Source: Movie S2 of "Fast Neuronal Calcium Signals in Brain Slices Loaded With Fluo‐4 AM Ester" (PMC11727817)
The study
The authors load hippocampal slices from 30- to 40-day-old C57Bl6 mice with the calcium dye Fluo-4 AM, stimulate them electrically, and test whether fast fluorescence imaging can report calcium signals from neurons as well as glia.

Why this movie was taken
It shows one slice in 10 µM bicuculline, which blocks GABA-A receptors and is used here to induce epileptic conditions. A pipette on the mossy fibre pathway (upper left) delivers six current pulses at 100 Hz. Single panel: the grey image is transmitted infrared light; the colour overlay is the fractional change in Fluo-4 fluorescence, heavily smoothed in space, from 0.8% (blue) to 3.2% (red). Lower values are not coloured and dark pixels are masked. Recorded at 2000 frames/s; each movie frame averages four, so about 2 ms per frame. No clock, stimulus marker, colour bar or scale bar is shown in the frames provided.

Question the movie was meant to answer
With GABA-A receptors blocked, where and when does the calcium signal change around the stimulation, and how large is it?

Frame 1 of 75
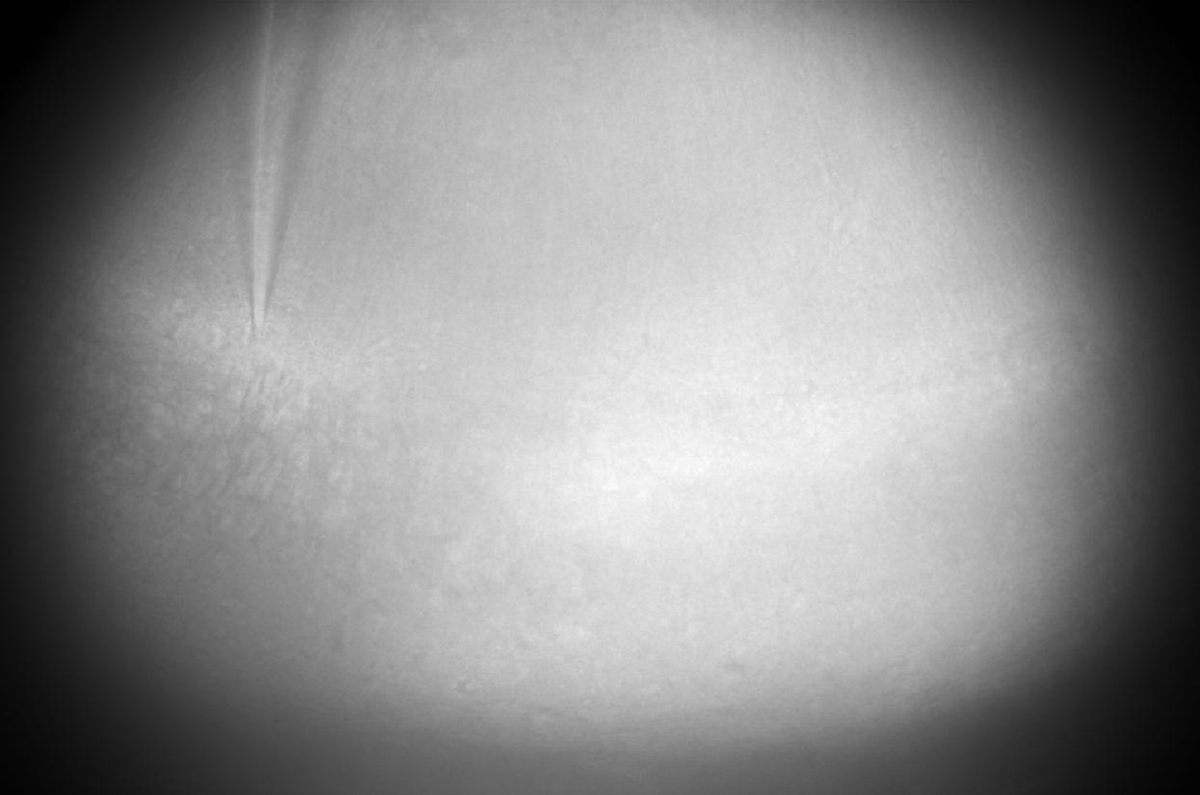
The slice is at rest, with its hippocampal circuit intact but its fast inhibition removed. Mossy fibres, the axons of dentate granule cells, release glutamate from large boutons onto the proximal dendrites of CA3 pyramidal cells. Those cells also excite one another through recurrent collaterals and project onward to CA1 through Schaffer collaterals. Normally, interneurons driven by the same inputs open GABA-A receptors and keep this excitation brief and local. Bicuculline blocks those receptors, so a short volley could recruit far more of the network.

The pipette tip rests on a brighter band that fades a short way beyond it, probably the end of the mossy fibre layer, stratum lucidum. The coarse, granular tissue beside it is probably the CA3 cell-body layer, though infrared contrast alone cannot settle that. On the setup described in PMC13167447, the field takes in the last part of CA3 and much of CA1, so this one may too. Six pulses at 100 Hz span about 50 ms of a roughly 150 ms movie. Fluo-4 AM enters neurons and glia alike, so timing must help separate them: calcium enters firing neurons within milliseconds, whereas astrocytes respond within hundreds of milliseconds and peak after seconds (PMC4444818).

No calcium change reaches the 0.8% threshold anywhere, neither at the tip nor in the distant tissue. Disinhibition alone is therefore not producing a detectable population burst at this moment, although smaller or sparse activity would be hidden by the threshold and smoothing.

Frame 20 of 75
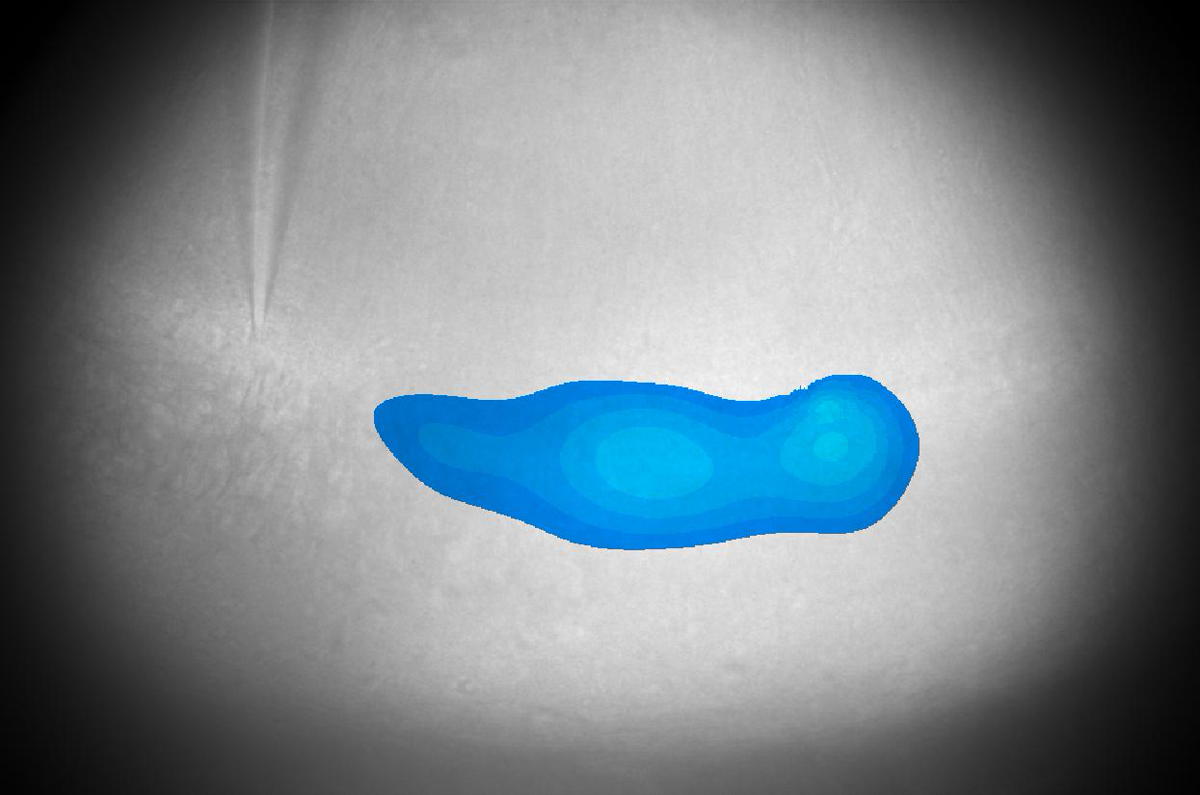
Calcium has risen in a long strip of tissue beyond the stimulation site, most likely as the volley invades CA3 axons and excites pyramidal cells along them. Nothing crosses threshold for the first 36 ms; the whole strip then appears within a single 2 ms frame. That suits entry through voltage-gated calcium channels and NMDA receptors better than slow glial release. The amplitude is still small, about 1.0% at the strongest points.

The strip begins about where the presumed mossy fibre band fades, while tissue at the tip stays below threshold. The pulses therefore seem to act through axons and their synapses rather than by broadly depolarising nearby cells. The strip runs away from the stimulated part of CA3, probably toward CA1. With the same placement of the pipette, distant calcium in another study came partly from the axons of stimulated cells and partly from glutamate-driven cells (PMC13167447), so Schaffer collaterals and their targets are candidates as well as CA3 cells joined by recurrent collaterals.

The two stronger foci may be groups recruited more densely, although uneven dye loading and smoothing could also produce them. Both reach about 1.0% together, so no direction of spread can be read at this frame rate.

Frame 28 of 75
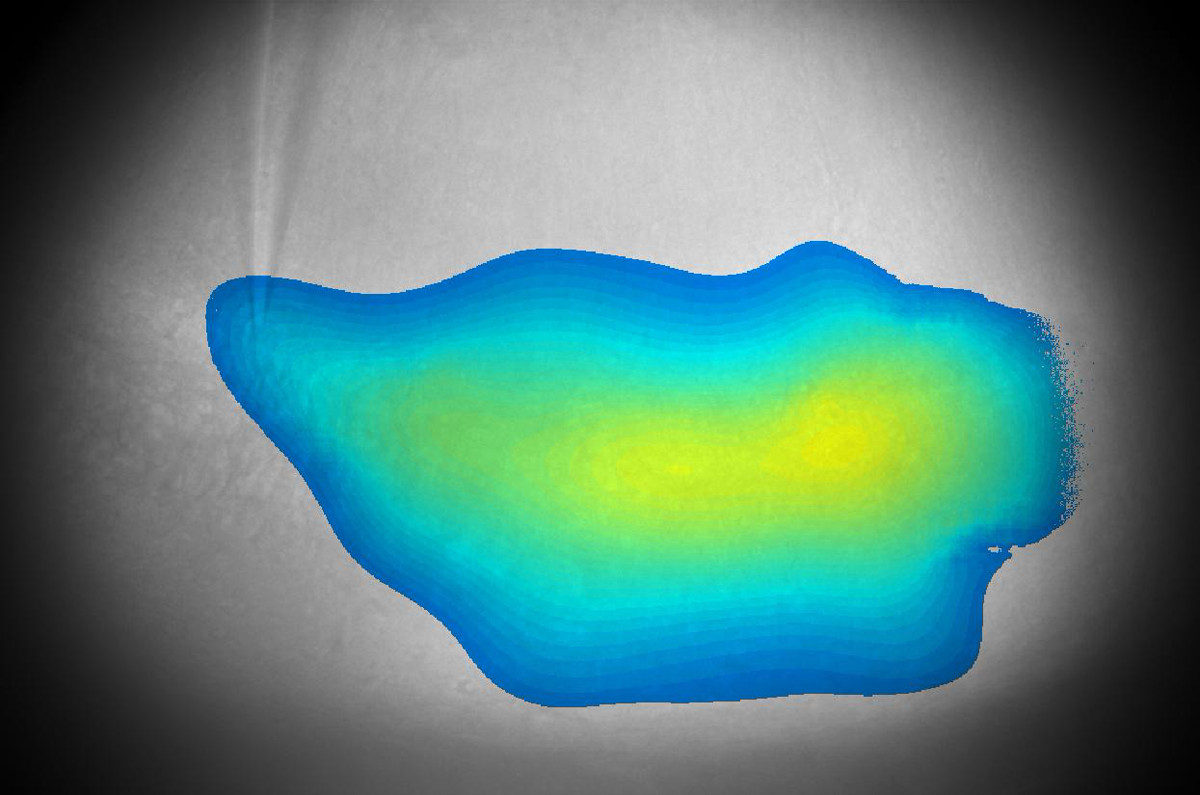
Calcium is building up along the whole responding strip at once, as expected if pulses keep driving axons and pyramidal cells to admit calcium faster than they can clear it. Over about 16 ms the peak rises from 1.0% to 1.9%, most steeply between 40 and 46 ms, when the distant focus gains about 0.5%. That speed favours neuronal voltage-gated and NMDA-receptor entry; Fluo-4 probably sums calcium from successive spikes.

The two foci stay in place as they strengthen. The middle focus is marginally ahead at 42 ms, and the one farther from the pipette becomes strongest from 44 ms. The responding area widens mainly because flanking tissue crosses threshold, so no travelling wave is evident. Excitation freed from GABA-A inhibition, in CA3 or in its CA1 targets, could amplify this distant response, though this recording has no control. The broad flanks may include dendrites, but smoothing spreads the signal and the dark-pixel mask cuts its far edge.

Tissue at the tip crosses threshold by about 42 ms and reaches about 1.0%, so the earlier absence of signal there reflected a subthreshold or slightly later rise.

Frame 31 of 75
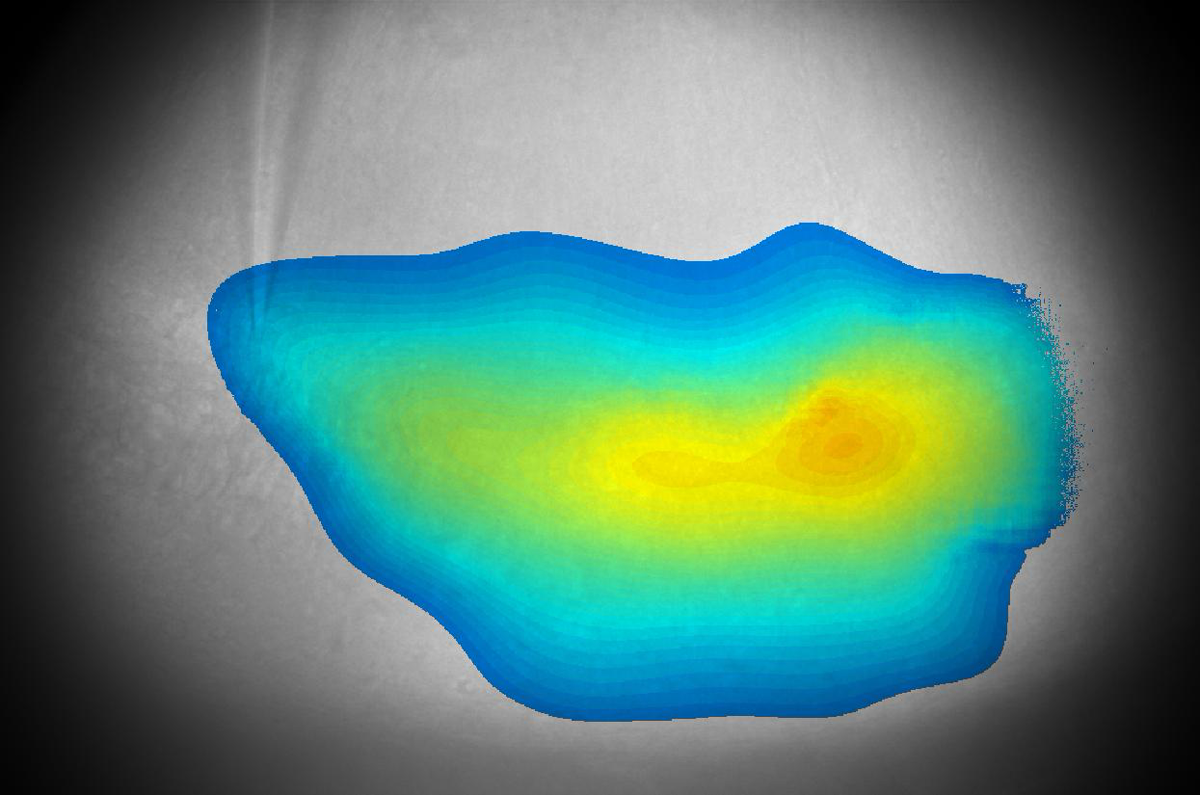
The responding neurons are still taking in calcium faster than they clear it, but the rise is now uneven along the strip. Over about 6 ms the peak climbs from roughly 1.9% to 2.2%. The focus farther from the pipette steps up first and then levels off, while the middle focus holds for about 2 ms before catching up, until a high-calcium bridge joins them. Tissue near the tip gains little, and the responding area widens mainly along its shallow flanks.

A distant group that leads is hard to explain by current spreading passively from the pipette. It fits synaptic or recurrent excitation there, with each cell group adding calcium as it fires another spike or burst. Still, a lead of one or two frames is close to frame-to-frame noise, and denser dye loading could exaggerate that focus, so this is not proof that activity travels back toward the pipette. The earlier description of the whole strip rising at once holds only approximately here.

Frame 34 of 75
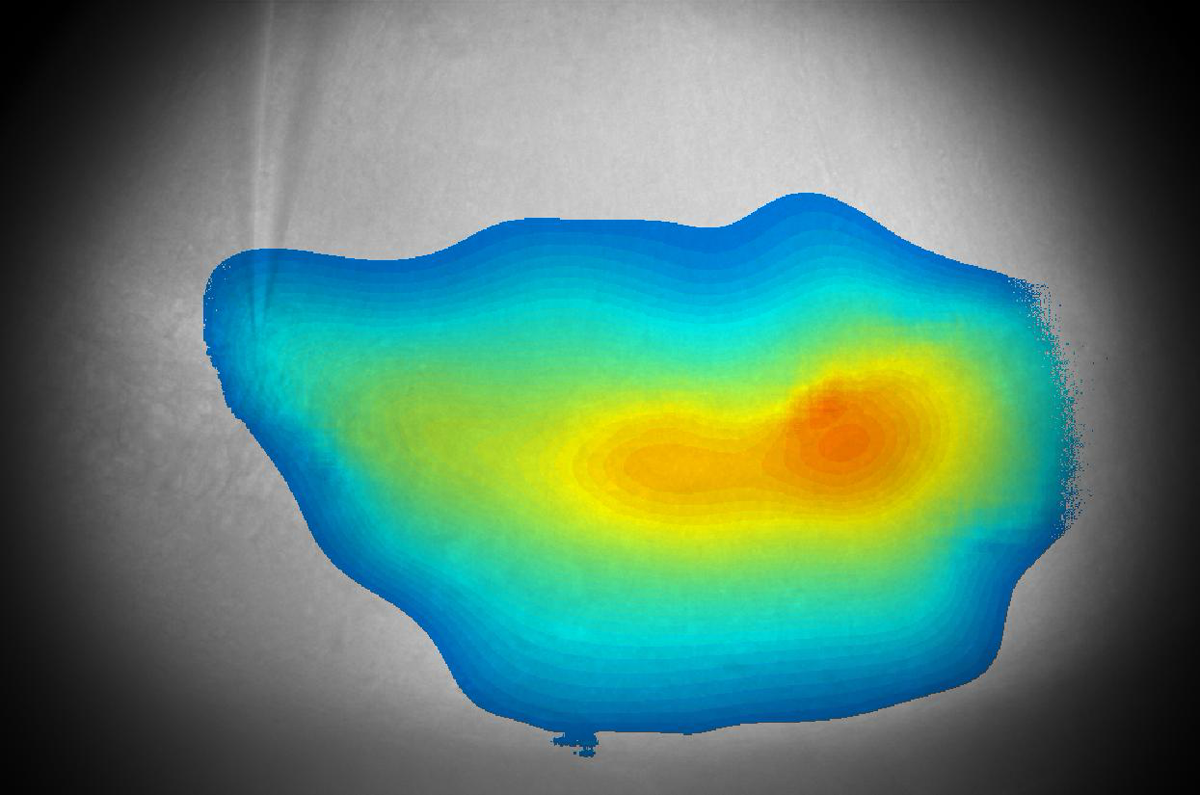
The responding neurons take in another burst of calcium after a brief pause. The signal holds or dips very slightly for about 2 ms, then jumps in the next 2 ms and climbs a little more, taking the peak from about 2.2% to 2.4%. Both foci rise in the same step, the distant one more, while tissue near the pipette gains less. A pause and jump suggest another synchronous round of spiking, with calcium channels opening together across the group and Fluo-4 adding the new entry to what has not yet been cleared. Either a further stimulus pulse or recurrent excitation freed from GABA-A inhibition could trigger it; without a stimulus marker they cannot be told apart, and flicker may exaggerate the step.

The high-calcium bridge noted earlier vanished and then returned, so it was probably fluctuation, and the distant focus's earlier lead is not repeated here. That weakens any case for activity spreading back toward the pipette.

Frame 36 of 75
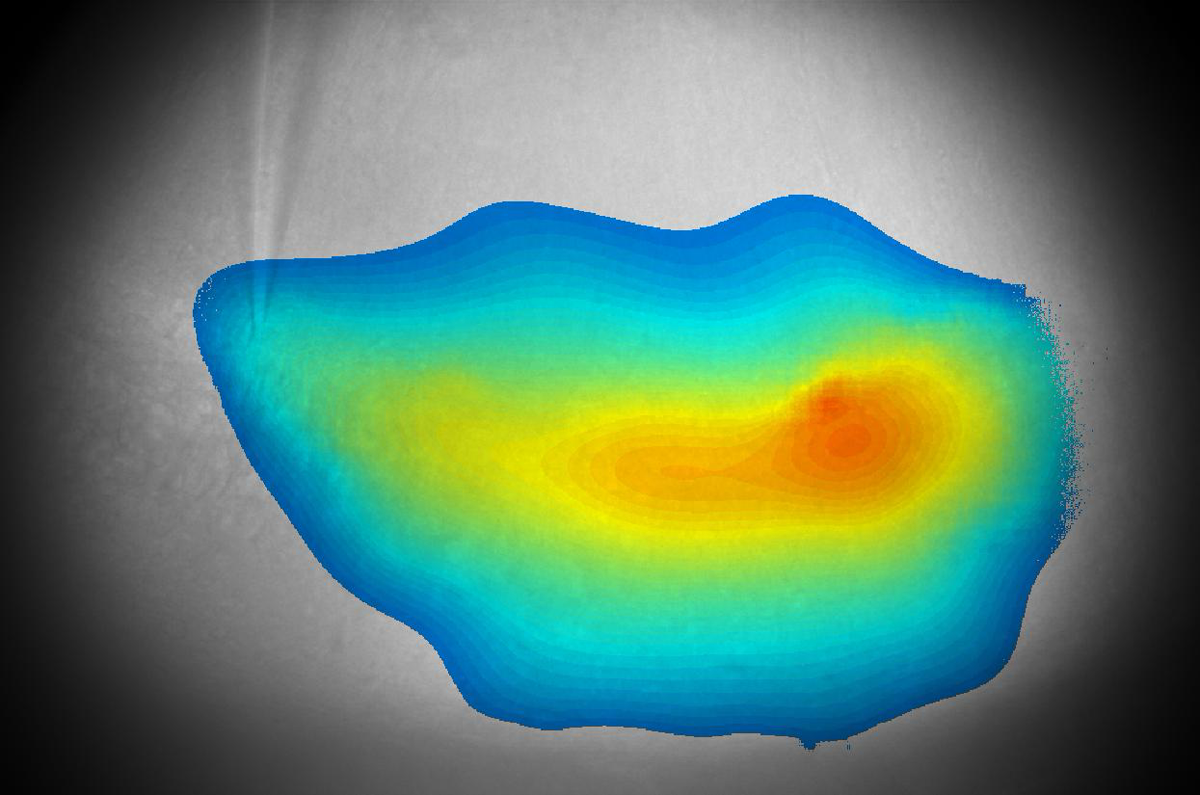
The responding neurons have nearly paused in the two foci, while calcium is still rising nearer the pipette. Over these 4 ms both foci tick up in the first 2 ms and then slip back almost as far, leaving the distant one near 2.4% and the middle one near 2.2%. The tissue between the pipette and the middle focus climbs most, from about 1.8% to 1.9%, chiefly in the second 2 ms. Cells there may be firing another round just after the distant group, driven by recurrent collaterals or by a further mossy fibre volley. They could equally be catching up through calcium entry into dendrites or mossy fibre boutons.

The pause in the foci may be a gap between rounds of firing or a first approach to balance between entry and clearance; Fluo-4 is unlikely to be saturated at so small a fractional change. The pipette-side lead is a single frame and the threshold edge near the tip wavers, so it does not yet count as spread.

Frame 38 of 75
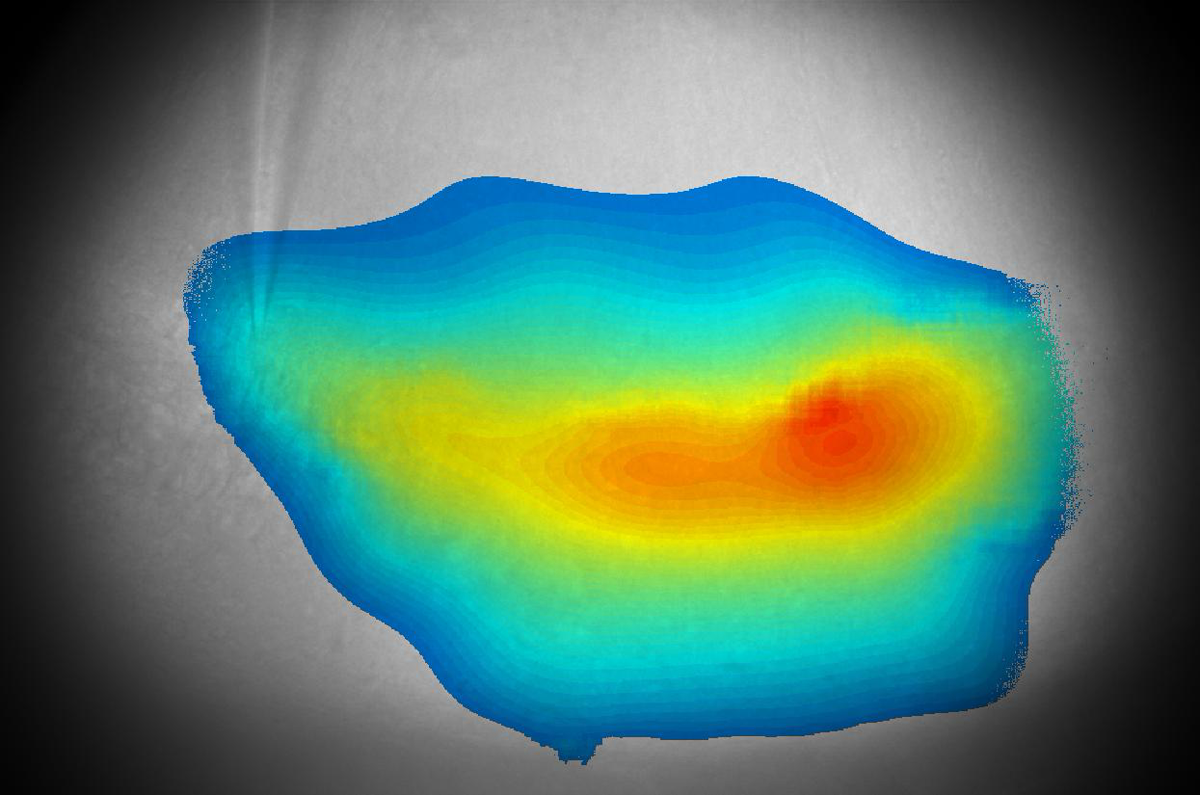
The responding neurons resume net calcium gain along most of the strip. Over about 4 ms the distant focus climbs from roughly 2.4% to 2.6%, and the middle focus rises in the same two frames from about 2.2% to just under 2.4%. The levelling at the distant focus was therefore a brief pause, not the balance of entry and clearance. A shared rise after a pause again fits a synchronous round of spiking. It follows the previous jump by roughly 8–10 ms, close to the stimulus interval, so further mossy fibre volleys could be pacing it, but two steps are too few to exclude recurrent bursting or flicker.

The pipette-side gain persists and grows slightly, although no front moves along the strip. Tissue flanking the strip on the pipette-shaft side crosses threshold more widely, perhaps as dendrites or axon terminals add calcium. The gradient there is shallow and smoothed, so this means a small increase rather than calcium spreading through the tissue.

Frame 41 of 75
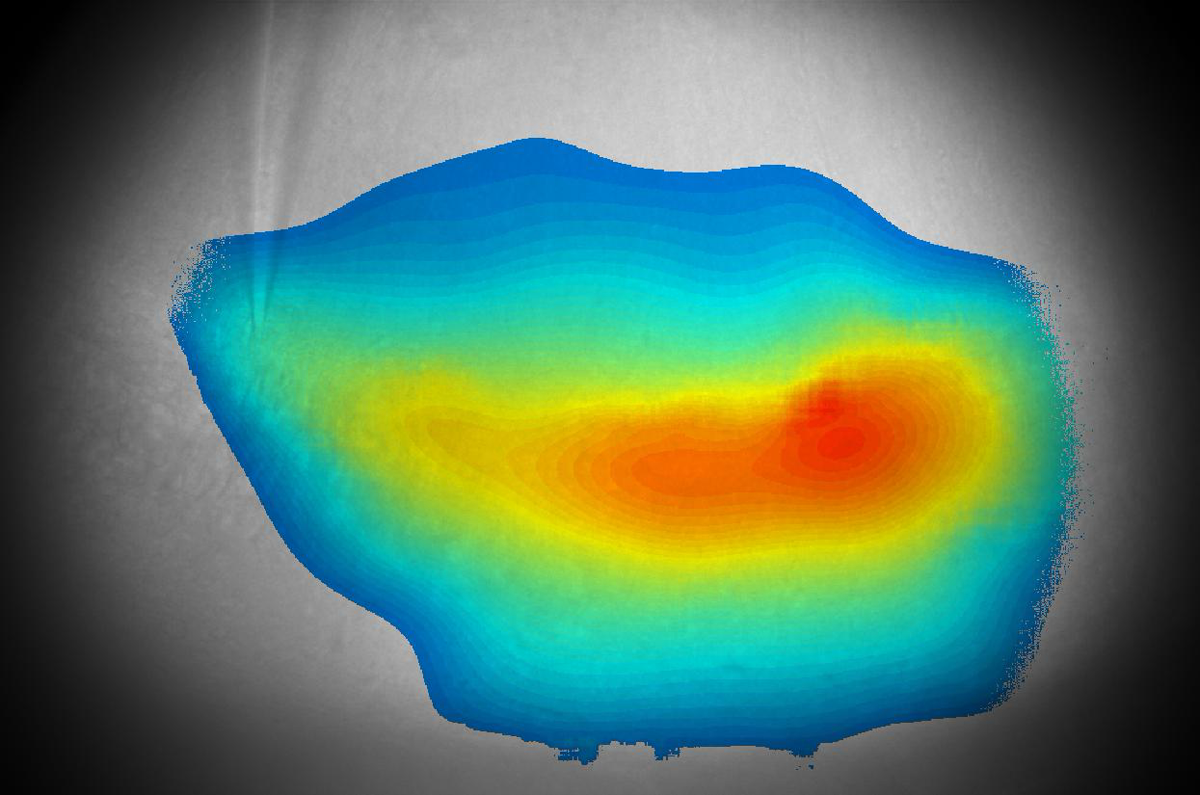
The responding neurons keep gaining calcium, but net accumulation is slowing in the most active group while the cells nearer the pipette catch up. Over about 6 ms the distant focus wavers and ends only slightly higher, just over 2.6%, whereas the middle focus holds for 2 ms and then climbs in two successive frames from just under 2.4% to nearly 2.5%. A continuous high-calcium bridge now joins them. Clearance by buffers and pumps may be offsetting more of the entry at the distant focus, or its cells may be firing less as their calcium channels inactivate. The middle group is probably still firing, though smoothing from its neighbour could add to its rise.

The pipette-side tissue dips and recovers, ending higher, at about 2.1%, so no front moves along the strip. The flanks waver near threshold, but tissue on the pipette-shaft side ends with a wider responding area, a weak sign that signal is still growing there. The small rises do not fall in one shared frame, so this stretch neither supports nor excludes a stimulus-paced rhythm.

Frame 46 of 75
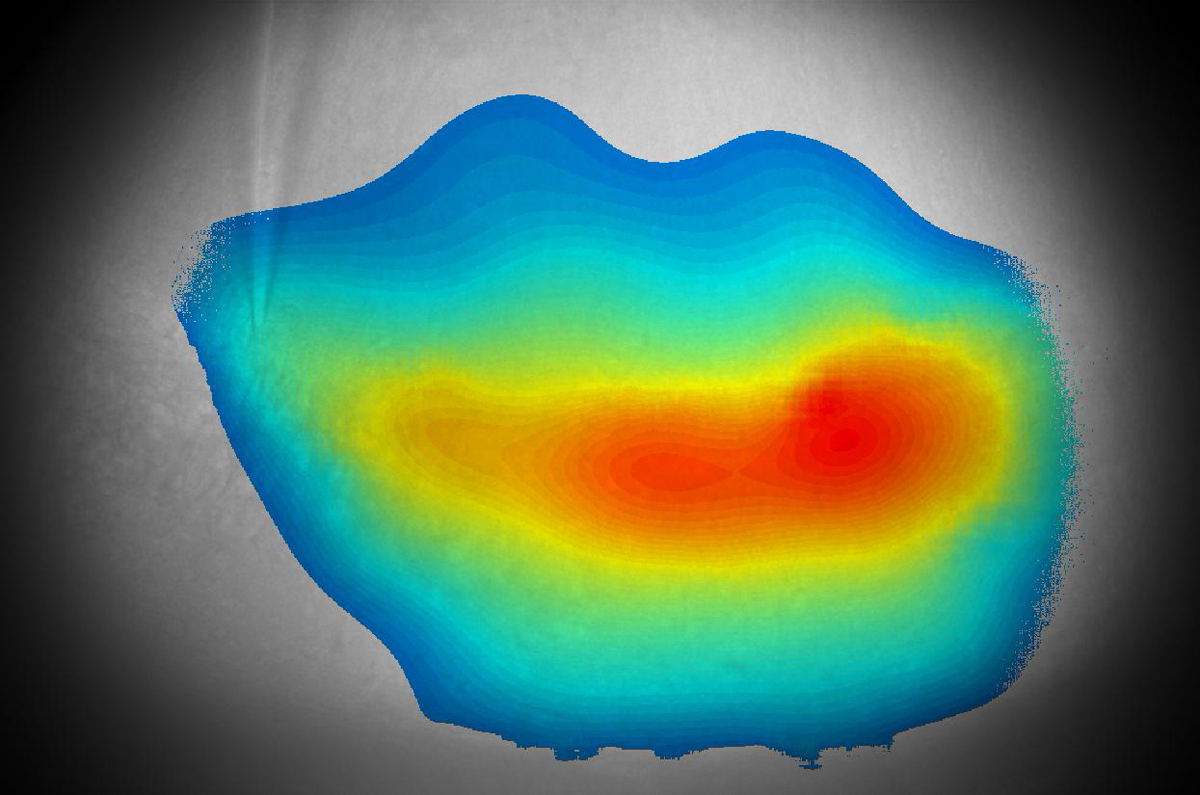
The responding neurons are adding calcium more slowly, and entry and clearance are probably approaching balance. Over about 10 ms the distant focus rises from roughly 2.6% to 2.8%, starting with a 2 ms step at about 84 ms after a slight pause and then creeping upward. The middle focus climbs by small, steady amounts from nearly 2.5% to just over 2.6% and slips back a little at the end. Calcium channel inactivation, pumps and fewer spikes could all contribute.

The distant step is shared by the pipette-side tissue and follows the last by about 10–12 ms, which is compatible with stimulus pacing, but recurrent bursting or flicker could still explain it, and the middle focus shows no distinct step. Pipette-side tissue reaches about 2.2% without a moving front, while calcium at the tip itself stops rising, near 1.4%, at about 82 ms and then wavers. The flank on the pipette-shaft side wavers but ends wider and slightly stronger, at about 1.1%, consistent with a weak rise in dendrites or axons.

